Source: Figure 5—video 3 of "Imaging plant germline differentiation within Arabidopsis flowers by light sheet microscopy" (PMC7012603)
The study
The authors develop light sheet microscopy for live imaging of germ cells inside Arabidopsis thaliana flowers. Floral buds are detached, sepals are removed to expose the anthers, and the bud is embedded in low melting point agarose medium in a capillary and filmed with a 10x objective.

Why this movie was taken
It is one of several tests of whether the method can follow subcellular events within the flower. The target is pollen mitosis I, the first division of the haploid microspore after meiosis, which is hard to catch in fixed tissue because it is short and poorly timed. Anthers holding microspores with laterally located nuclei were chosen. Magenta is the histone H2A reporter HTA10:RFP, which marks chromatin in nuclei throughout the flower; green is autofluorescence excited at 488 nm, which highlights the pollen wall. Single two-colour panel; images every 5 min, printed clock 0 to 190 min. Scale bar 10 µm. Whether each frame is a single plane or a projection is not stated here.

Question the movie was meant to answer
Can microspore division be followed live within the anther, and how does the chromatin of the microspores behave over time?

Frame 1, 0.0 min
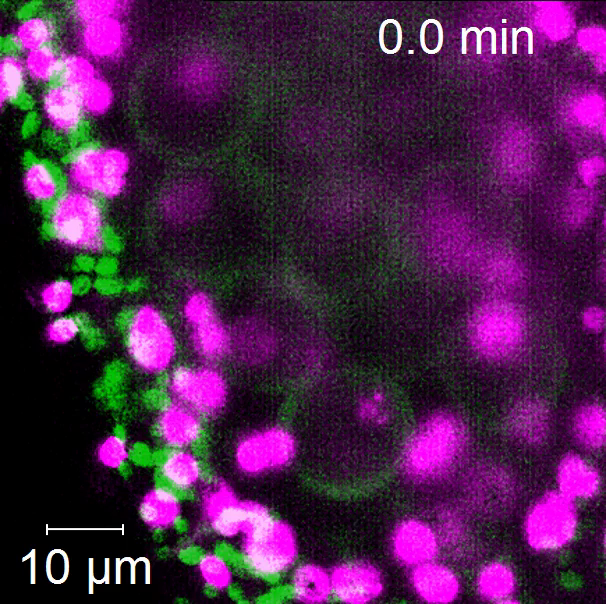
The anther encloses a locule of haploid microspores, the products of meiosis, within layers of somatic wall cells. The wall cells show bright HTA10:RFP nuclei along the anther's edge, among small autofluorescent bodies that are probably plastids. Larger bright nuclei, some paired, border the locule and probably belong to the tapetum, whose cells are often binucleate or polyploid and feed the developing pollen.

Each microspore builds its own wall, seen here as a faint autofluorescent ring about 16 µm across in the clearest cell. From other work, a large vacuole pushes the nucleus to one side before pollen mitosis I. That off-centre position sets up an asymmetric division into a large vegetative cell and a small generative cell, which later makes the two sperm. The movie asks whether this brief division can be followed through its chromatin inside the living anther.

The clearest microspore is still undivided but is probably already condensing its chromosomes. Its single chromatin patch, about 4 µm wide and close to the wall, is broken into separate bright clumps, as in late prophase or prometaphase; no metaphase plate or separated masses are visible. Two neighbours along the tapetum instead hold a dimmer, smoother, rounded nucleus about 6 µm across, as expected in interphase, though they are less sharply focused. All these microspore signals are weaker than those of the somatic nuclei, perhaps because of their haploid DNA content.

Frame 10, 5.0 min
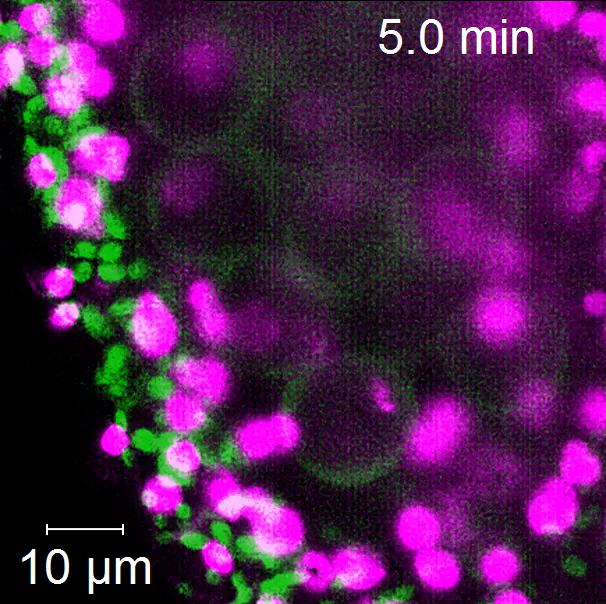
The clearest microspore has probably entered metaphase of pollen mitosis I, lining up its chromosomes. The loose, clumped HTA10:RFP patch has become one compact bar, about 4 µm long and 2 µm wide, with its brightest chromatin at one end. A whole-anther drift cannot explain this change of shape, although a small focus shift could contribute.

The bar lies close to the microspore wall and roughly parallel to it, as expected for a metaphase plate seen edge-on. The unseen spindle would then point across the cell, from wall to interior. From other work, this orientation places one chromatid set against the wall for the generative cell and the other inward for the vegetative cell.

The compaction took no more than 5 min, which supports reading the earlier clumps as chromosomes already condensed for mitosis. No chromatids have separated yet, and the somatic nuclei remain essentially unchanged.

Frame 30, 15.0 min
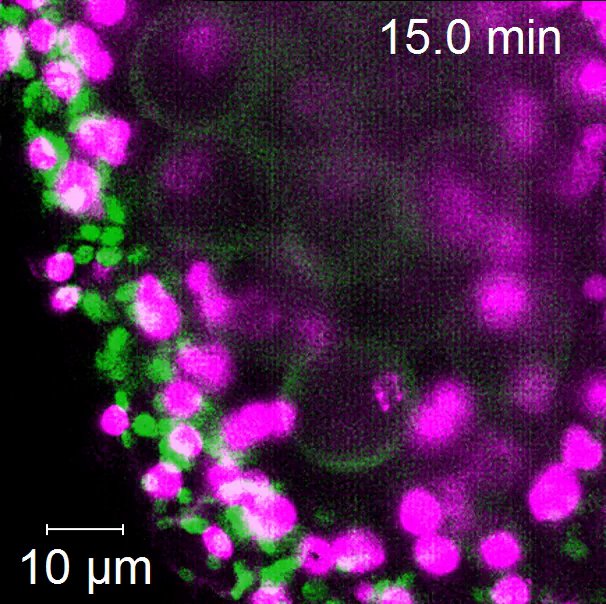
The clearest microspore has probably entered anaphase and is pulling its sister chromatids apart. Its chromatin is still a compact bar at 10 min, so the plate held for at least 5 min. By 15 min HTA10:RFP marks two thin, roughly parallel bands with a dim gap, their centres about 2 µm apart, in place of one bar. From other work, the anaphase-promoting complex triggers separase to cut cohesin, and spindle microtubules then draw the sisters apart, which would explain a long hold followed by an abrupt split.

The bands lie side by side along the wall-to-interior axis, supporting the spindle direction I inferred from the plate. The outer set is therefore positioned for the generative cell and the inner for the vegetative cell, though no dividing wall is visible. The bands still seem to approach each other at their ends, so a tilted, ring-shaped plate remains possible until they move farther apart. The somatic nuclei show no comparable division.

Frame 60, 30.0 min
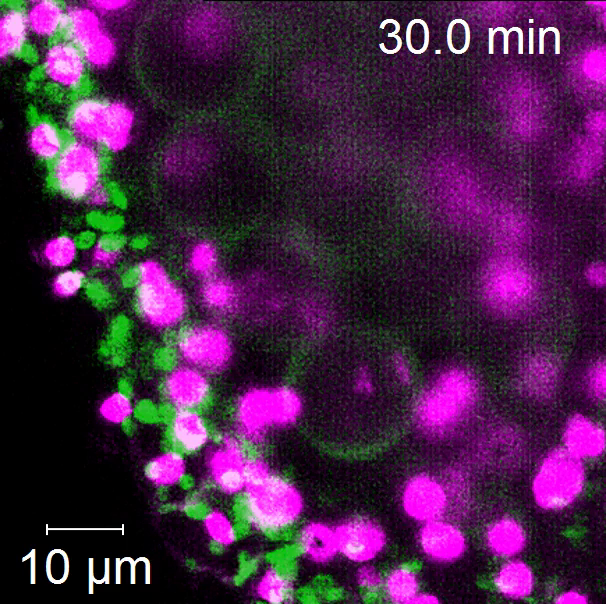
The microspore has completed chromosome segregation and is probably now in telophase. The HTA10:RFP bands, about 2 µm apart at 15 min, are two distinct masses roughly 4–4.5 µm apart by 20 min and about 5.5 µm apart by 25 min, with almost no further separation at 30 min. This fast-then-stalled movement fits anaphase, in which kinetochore microtubules probably shorten while the spindle elongates, and it rules out the tilted-ring plate I left open.

The outer chromatin set stays as a thin strip against the wall, while the inner set has travelled almost to the cell centre and become a small, compact mass. The spindle therefore acted asymmetrically within the cell, placing the presumed generative chromatin at the periphery and the vegetative chromatin inside. From other work, a phragmoplast now builds a curved wall between the sets; neither marker reveals it here. Both masses remain small and faint, so nuclear re-expansion is not yet evident.

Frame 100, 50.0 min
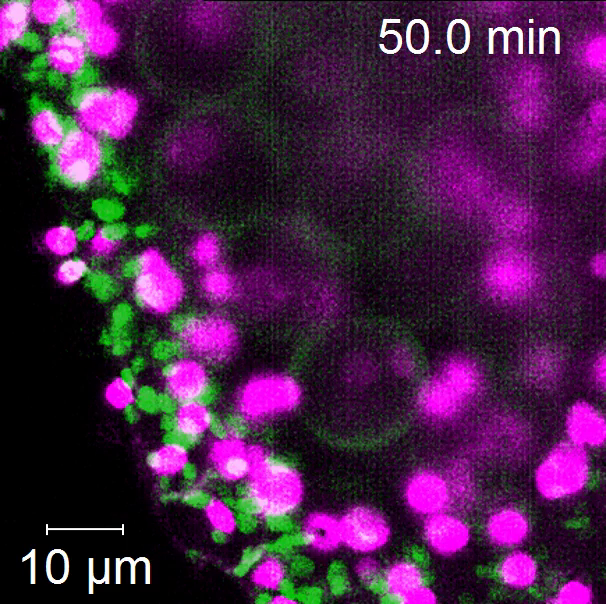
The microspore is leaving mitosis and its two chromatin sets are probably re-forming interphase nuclei. The inner HTA10:RFP mass, compact and about 2–3 µm across at 30 min, is already broader and more diffuse at 35 min. From 40 min it is a dim, rounded patch, about 5 µm wide by 50 min. Decondensation would spread the same histone-marked DNA through a larger volume, explaining the swelling and fading together. A focus shift could contribute, but the microspore wall remains traceable.

The outer set also softens, from a thin strip to a short, wider oval, yet stays smaller and somewhat brighter against the wall. This is the first hint of unequal daughter nuclei: in Arabidopsis pollen, the vegetative nucleus becomes dispersed while the generative nucleus stays condensed. The sets remain about 5.5 µm apart, so segregation has ended and nuclear remodelling has taken over. Neither marker resolves a nuclear envelope or a dividing wall, so completed cytokinesis cannot be claimed.

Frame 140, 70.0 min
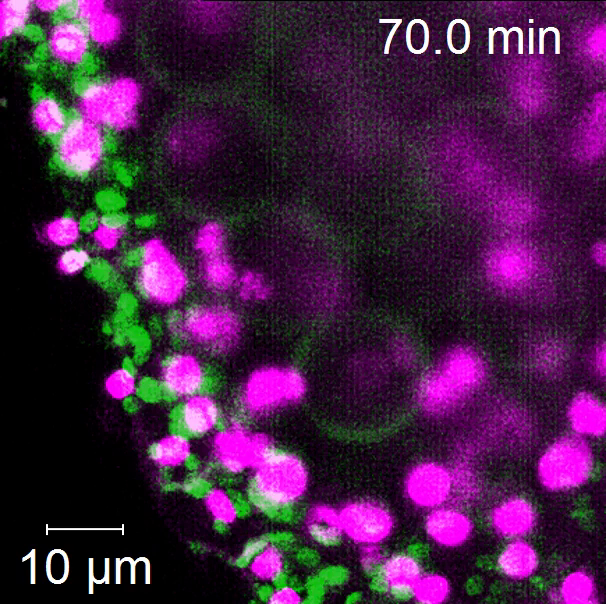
The two chromatin sets of the divided microspore are probably settling into different interphase states. The inner, presumed vegetative set keeps swelling, to about 5 µm across by 70 min. Its HTA10:RFP signal is dim but still distinct, at roughly 60% of the outer set's peak. The outer, presumed generative set remains a smaller, brighter oval of about 3 by 4 µm against the wall. This strengthens the early hint of unequal nuclei, although slight focus changes also affect such weak signals, and no dividing wall is visible.

A second microspore, beside the tapetum, is probably condensing its chromosomes for pollen mitosis I. Until 50 min its nucleus is a dim, rounded patch about 6–7 µm across, as bright as another undivided microspore nucleus and much dimmer than the tapetal nuclei. At 55 min the patch hollows out and small specks appear at its rim, as when chromosomes condense beneath the nuclear envelope. From 60 min they have gathered into a brighter, clumpy cluster about 4–5 by 3 µm, which persists to 70 min. A fragmenting tapetal nucleus is unlikely given the dim, microspore-like nucleus that came before. No clear plate or separation is visible yet.

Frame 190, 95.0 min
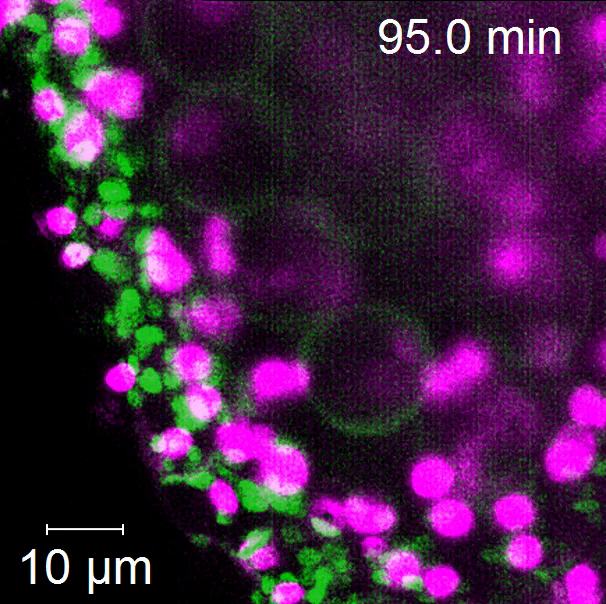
The second microspore, beside the tapetum, has probably separated its chromatin in pollen mitosis I. Its HTA10:RFP cluster contracts to one compact body about 3.5 µm across at 75 min, then opens at 80 min into lumps strung along an oblique line. From 85 to 95 min two unequal, fading patches lie about 4 µm apart, a small one toward the tapetum and a larger, more diffuse one inward. Anaphase at about 80 min followed by decondensation would give this order, as in the first microspore. The plate is never seen edge-on and the patches are faint, so a division tilted to the focal plane, or chromatin leaving focus, limits certainty. Bleaching is unlikely, because nearby tapetal nuclei stay bright.

In the first microspore the presumed vegetative nucleus swells to about 6 µm and moves. It swings roughly 3 µm within the cell between 70 and 90 min, while the presumed generative nucleus stays against the wall, about 5 µm from it throughout. Because the outer nucleus hardly shifts, rotation of the whole cell does not explain this. The cytoskeleton or a rearranging vacuole probably carries the nucleus, although a tilt in focus could add to the apparent path. The brightness contrast between the two nuclei persists.

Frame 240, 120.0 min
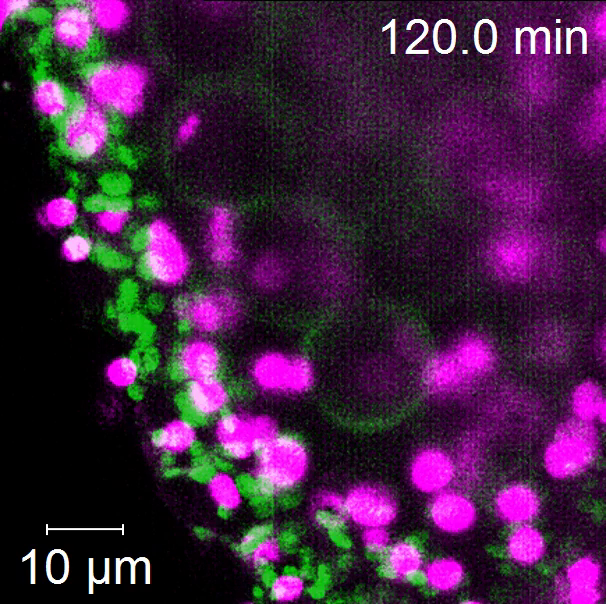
Another microspore along the tapetum is entering pollen mitosis I. Its HTA10:RFP signal stays a diffuse, rounded nucleus about 6–7 µm across, off-centre near the wall, until 110 min. It breaks into bright clumps at 115 min and becomes a compact bar about 4 by 2 µm at 120 min. Condensin probably compacts the chromosomes before the spindle aligns them. The bar lies close and roughly parallel to the nearest wall, as in the first microspore, so it is probably a metaphase plate seen edge-on. This cell shows the preceding interphase nucleus, and its condensation takes only about 10 min, which helps explain why fixed tissue misses it.

The second microspore's separated patches give way to one rounded, diffuse patch about 5 µm across, spreading from 100 min and clear by 110 min. This is smaller than the 6–7 µm nucleus the cell had before condensing, as expected for a re-forming daughter nucleus, perhaps with its sister overlapping it. A broader haze farther inward was already there at the start, before any condensation, so it is not a product of this division and probably belongs to another cell at a different depth. The first microspore keeps its diffuse inner and compact outer nuclei.

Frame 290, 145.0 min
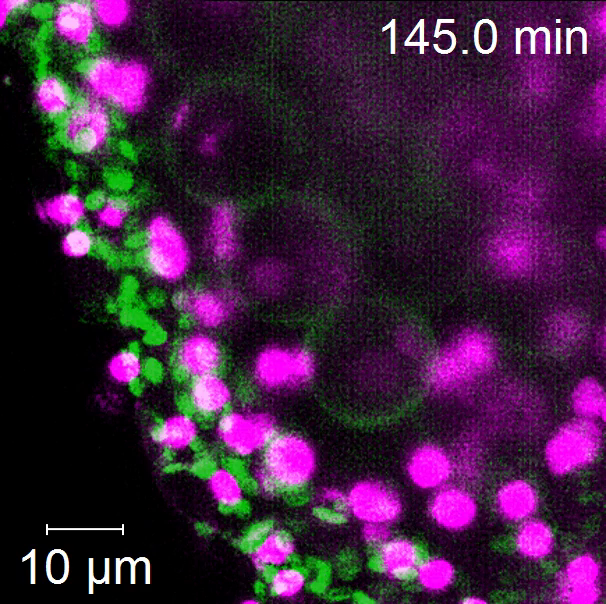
The third microspore divides its chromatin, supporting the metaphase reading. The HTA10:RFP plate stays compact and close to the wall through 130 min, so it holds for at least 10 min, probably until every kinetochore is attached and the spindle checkpoint is satisfied. By 135 min it has opened into two close bands, and by 140 min the sets are about 4.5 µm apart. They reach only about 5 µm by 145 min, so separation is already slowing, as in late anaphase or telophase.

As in the first microspore, the outer set stays as a thin strip at the wall while the inner set moves inward as a slightly broader mass, already dimmer than the outer one by 145 min. Repeating this timing and geometry suggests a controlled asymmetric programme that places presumed generative chromatin peripherally. No dividing wall is visible.

The second microspore keeps one rounded nucleus about 5 µm across, with no new condensation, which fits a cell that has finished its nuclear division. The tapetal nuclei do not divide.

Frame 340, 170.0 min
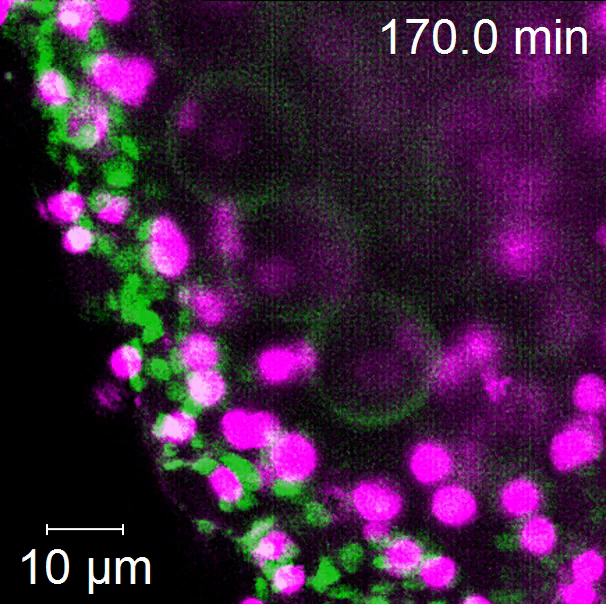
The third microspore is leaving mitosis, and its two chromatin sets are probably re-forming unequal nuclei. The inner, presumed vegetative set dims by 150 min while still compact, then spreads at 155 min into a diffuse patch, about 4–5 µm wide by 170 min. The outer, presumed generative set stays a thin strip at the wall until about 155 min, then rounds into a small oval about three times brighter than the inner patch. They remain about 5–5.5 µm apart. This order repeats the first microspore, where spreading also followed the first clear separation by about 15 min, so the difference probably arises from earlier and greater decondensation of vegetative chromatin.

A fourth microspore may be entering pollen mitosis I beside a tapetal nucleus. Small chromatin specks appear between that nucleus and a diffuse haze at 160 min, sharpen into scattered clumps at 165 min and gather into a cluster about 3–4 µm wide by 170 min, as condensed chromosomes would in prometaphase. The second microspore passed from specks to cluster in the same way. The haze persists, so it is probably not the source, and no interphase nucleus could be picked out beforehand. No plate is visible, and breakdown or a focus change of the adjacent, dimming tapetal nucleus remains possible.

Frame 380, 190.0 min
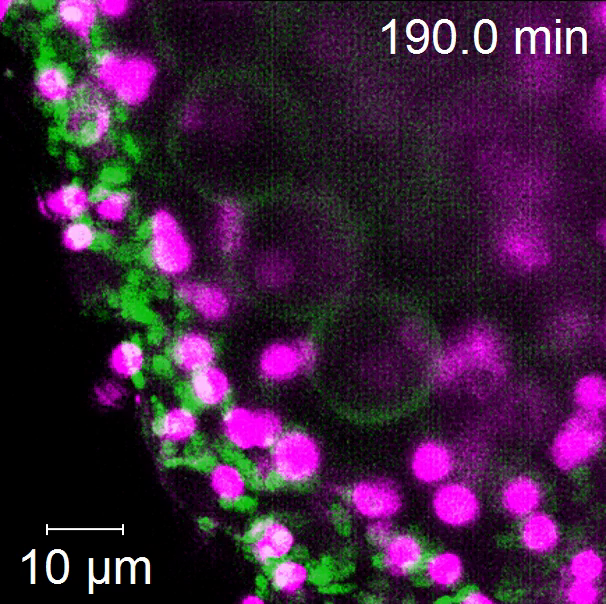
The fourth microspore has probably gone through the chromatin changes of pollen mitosis I, but its segregation is not clearly resolved. Its HTA10:RFP clumps stay in a tight cluster at 175 min, open into a wider, loop-like arrangement at 180 min, and blur into a broad, arched patch by 190 min. A division viewed obliquely, followed by decondensation, could produce this sequence, which resembles the second microspore's. Without a plate or two clear sets, chromatin leaving focus or overlap with the adjacent nucleus remains possible.

The third microspore keeps two nuclei about 5 µm apart. The presumed generative one slowly dims as it rounds up, while the presumed vegetative one holds its brightness, widens to about 5 µm and swings about 2.5 µm within the cell. The first microspore's vegetative nucleus moved in a similar way after its division, so this may be part of settling after mitosis. The movie therefore follows two microspores clearly from condensed chromosomes through segregation to unequal daughter chromatin, at different times within one locule, so their divisions are not tightly synchronous. Neither completed cytokinesis nor later cell fate is shown.

Wall-cell plastids shift around their nuclei, probably carried by cytoplasmic movement, suggesting that the somatic tissue remains active.

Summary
Haploid microspores mature in a locule lined by tapetum, and each prepares for an unequal division by holding its nucleus near its wall. HTA10:RFP follows the chromatin.

The first microspore has condensed clumps at 0 min, a plate at 5–10 min and two close bands at 15 min. By 25–30 min its sets are just over 5 µm apart, one at the wall and one inside. From 35 min the inner set spreads and dims, reaching about 6 µm, while the outer set stays smaller and brighter.

The third microspore repeats this: an interphase nucleus until 110 min, clumps at 115, a plate at 120–130, bands at 135, separated sets at 140–145 and a spreading inner set from 155 min. Kinetochore attachment probably sets the plate's duration, and a spindle running from wall to interior probably gives the unequal placement.

The second microspore probably divides too: specks at 55 min, a cluster at 60–70, a compact body at 75, and two faint sets about 4 µm apart at 85–95 min. The fourth (from 160 min) shows similar condensation, but its segregation is unclear. The somatic nuclei show no clear division.

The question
Yes for nuclear division: chromatin can be followed through pollen mitosis I inside the living anther. The first microspore shows this at 0–50 min, and the third, at 110–170 min, adds the preceding interphase. In the third, visible condensation to spreading of the inner set takes about 40 min. Its chromatin condenses, aligns, separates, then decondenses more on the inner, presumed vegetative side.

The answer is partial for cell division as a whole. No phragmoplast or dividing wall is visible, so cytokinesis and daughter identity are inferred. Five-minute sampling leaves only one or two frames of anaphase; the second microspore is faint and the fourth remains ambiguous.

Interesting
1. Microspores in one locule divide more than 100 min apart (plates at 5 and 120 min, with the second cell probably near 75 min). Each may use its own size or maturation threshold after meiotic synchrony is lost. The asynchrony is clear; its cause is a guess. Tracking volume and a cell-cycle reporter across whole locules would test this.

2. The outer chromatin sets face different directions: toward the nearby anther wall in the third microspore, and probably in the second, but away from it in the first. Polarity may therefore be set within each microspore, perhaps inherited from the tetrad, rather than by the tapetum. Confidence is low with so few cells. Three-dimensional tracking from the tetrad stage, with a microtubule marker, would test it.

3. After division the presumed vegetative nucleus moves while the presumed generative one stays at the wall: about 3 µm in the first microspore at 70–90 min and 2.5 µm in the third at 170–190 min, with about 5 µm kept between them. The cytoskeleton or vacuole may drive this, and it may precede the later association of generative cell and vegetative nucleus known from other work (PMC4367165). The movement is clear in the plane; its cause and meaning are guesses. Three-dimensional tracking with cytoskeletal inhibitors would test it.

4. Some presumed tapetal nuclei dim or change shape: one beside the locule goes from two bright bodies at 30 min to a faint streak by 145 min. This could be early tapetal death, which is strong at anther stage 10 (PMC8998314), or nuclei leaving focus, or imaging stress. Confidence is low. Z-stacks with a tapetal marker and a cell-death reporter, at lower light doses, would distinguish these.

